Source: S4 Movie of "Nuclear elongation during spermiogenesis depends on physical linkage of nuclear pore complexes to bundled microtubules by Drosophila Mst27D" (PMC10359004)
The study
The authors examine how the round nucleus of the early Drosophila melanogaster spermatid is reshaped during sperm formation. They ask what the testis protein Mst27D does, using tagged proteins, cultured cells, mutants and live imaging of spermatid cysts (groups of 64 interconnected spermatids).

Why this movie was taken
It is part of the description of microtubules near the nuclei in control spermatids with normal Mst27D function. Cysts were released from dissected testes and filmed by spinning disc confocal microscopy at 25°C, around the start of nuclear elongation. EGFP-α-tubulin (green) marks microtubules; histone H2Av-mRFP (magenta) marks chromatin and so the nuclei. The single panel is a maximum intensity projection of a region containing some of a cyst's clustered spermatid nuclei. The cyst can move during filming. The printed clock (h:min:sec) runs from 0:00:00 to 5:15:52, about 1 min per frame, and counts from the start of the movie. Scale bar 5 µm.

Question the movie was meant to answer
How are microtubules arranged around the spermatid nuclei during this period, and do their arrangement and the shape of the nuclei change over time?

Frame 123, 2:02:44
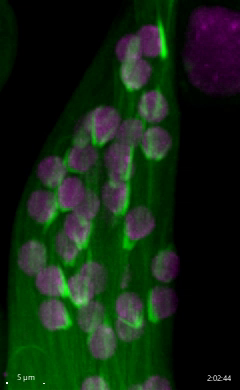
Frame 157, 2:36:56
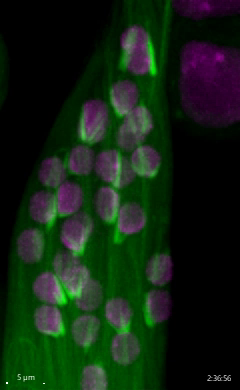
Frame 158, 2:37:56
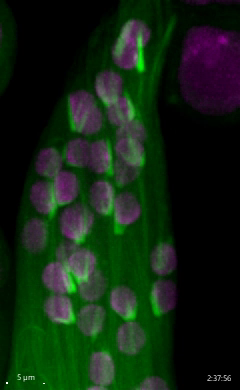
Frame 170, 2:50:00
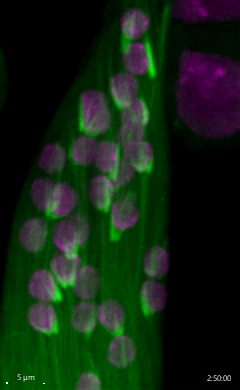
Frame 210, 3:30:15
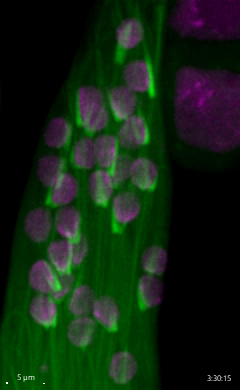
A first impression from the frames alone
The straight microtubule strip overhangs its nucleus while the chromatin face beside it flattens. The frames show a nearly straight strip touching one flank. Around 3:00 to 3:30 its rear end diverges from the curved chromatin edge, leaving a gap, and projects behind the nucleus. Its length stays near 5 to 5.5 µm while the nucleus becomes clearly D-shaped beside it by about 4:10. Inference: the sheet may act as a stiff, pre-formed straight template to which the envelope is progressively fastened, rather than a flexible coat following nuclear shape. The movie shows order and position, not cause.

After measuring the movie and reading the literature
Straight microtubule bundle lies beside a flattened nucleus
In developing fly sperm a straight microtubule bundle often lies along a flatter side of the still nearly round nucleus and sticks out behind it, but in the nucleus followed here the face did not flatten measurably over the last two hours, so the movie does not show the bundle gradually moulding it.

The tests that would establish a template cannot be run on this file, and those that could be run on its timing came out against it. No envelope or basal-body marker, single sections or cutting experiment is available.

Early Drosophila spermatid nuclei carry a microtubule sheet, the dense complex, on their pore-bearing side. The first reader proposed that it is a stiff, ready-made straight template to which the nucleus is progressively fastened.

The static picture largely holds. The named strip is straight in sampled frames from 101. The chromatin edge beside it is about half as curved as the opposite edge (0.22 against about 0.4 per µm), and the strip extends 0.65±0.10 µm behind the nucleus. In a hand-picked set, the strip side is flatter in 6 of 7 measurable S4 nuclei, and 8 of 8 have a rear overhang of 0.2-1.7 µm. One nucleus, A, has a strip but no consistently flatter face. In S5, 1 of 1 measured nucleus is flatter beside its strip.

The sequence does not hold. The gap exists by frame 115, over an hour before the reported time. From frame 163 to 290 face curvature, sagitta, nuclear length and overhang show no significant trend. The visible flattening at frames 96-126 coincides with the strip turning edge-on, so no straight-first order can be claimed.

The best reading is dense-complex anatomy. The overhang is most likely the junction with basal body, centriole adjunct and tail microtubules. This is inferred from the published arrangement, from S5 strips joining a tail stem and from Mst27D falling at the rear of one S6 bundle. Why the face is flat is untested here. The authors' joint bundling and pore-attachment model is favoured. A purely pre-formed rod fits poorly with S10B, where dense complexes are curved and stay curved or curl when polymerisation is blocked. The mutant movie shows no prominent flank strips by eye, consistent with the authors but not a measurement of face shape.

The source paper already calls the dense complex a stiff rod, shows and draws the straight bundle along a flat side (Fig 7) and redraws EM with a flattened side (Fig 1B). PMC7765066 gives the one-sided bundle and rear junction. What is left is a set of numbers, and the steady face of one tracked nucleus. Whether flattening is an early, self-contained step remains open and would need optical sections with envelope and basal-body markers, without rotation.

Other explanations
1. Straight pre-formed template bending the envelope to itself: about 10% as the cause of the flat face. For: straight strip, flatter face in 6 of 7. Against: no progression; nucleus A has a strip without a flatter face; the sheet wraps the nucleus early in S4, and dense complexes are curved at the start of S10B and stay curved or curl under demecolcine without losing their tubulin. The drug may change bundle mechanics.
2. Envelope and bundle straighten together through bundling and pore attachment (authors' model, Fig 7H): about 60%. For: mutant phenotype, Fig 7B-C. Against: S4 cannot separate joint from sequential change.
3. The timing at frames 96-126 is mainly rotation to edge-on view: about 60% (compatible with 2). For: width and curvature fall together. Against: the lasting two-sided asymmetry shows a real flatter face.
4. Rear gap is projection of a curved sheet, or chromatin edge versus unlabelled envelope: about 35%; cannot be excluded.
5. Bleed-through or saturation: under 5%.

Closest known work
Nearest: PMC10359004 (source, opened): same bundle, flat side and stiff-guide idea; left as new are only numbers (edge curvature, overhang, gap) and the lack of progression in one nucleus. PMC7765066 (opened): fixed and EM work; one-sided perinuclear bundle at leaf stage, nucleated at the centriole adjunct opposite to tail bundles with a basal-body gap; bundles lengthen beyond the nucleus after latrunculin; no live timing of face shape in the passages read. PMC11423811 (opened): centriole cap, adjunct collar, lateral centriole shift; supports the rear-junction reading; face shape not covered in the passages read. PMC13104979 preprint (opened): microtubule cage extends around and past the sperm neck and is proposed to stiffen it; later stages, acetylated tubulin.

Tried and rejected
Tests the claim needs and cannot get here: single optical sections with an envelope or pore marker (file is a projection), basal-body marker in S4, cutting or local depolymerisation, and a start of flattening seen without rotation. Tests run that came out against it: gap opening at 3:00-3:30, late D-shape trend, every strip having a flatter face (nucleus A). Mutant test: only by eye; without strips there is no reference side for face curvature.
Rejected artefacts: bleed-through, clipping, identity swap at 157-158.
Discarded values: nuclear length at frames 144-162 and opposite-edge fits at 108-132 and 246-288 (touching nuclei); neighbour outside frames 67-79; C at 80 and B at 80, 110, 170, 200 in a check (oblique strip, touching nuclei or failed edge fit); B at 110 would read nearly symmetric (0.03 against 0.06). B is scored on frames 230 and 260, F on 230 and 260, E and G on one frame each. Before about frame 60 the named strip is en-face and was not measured.

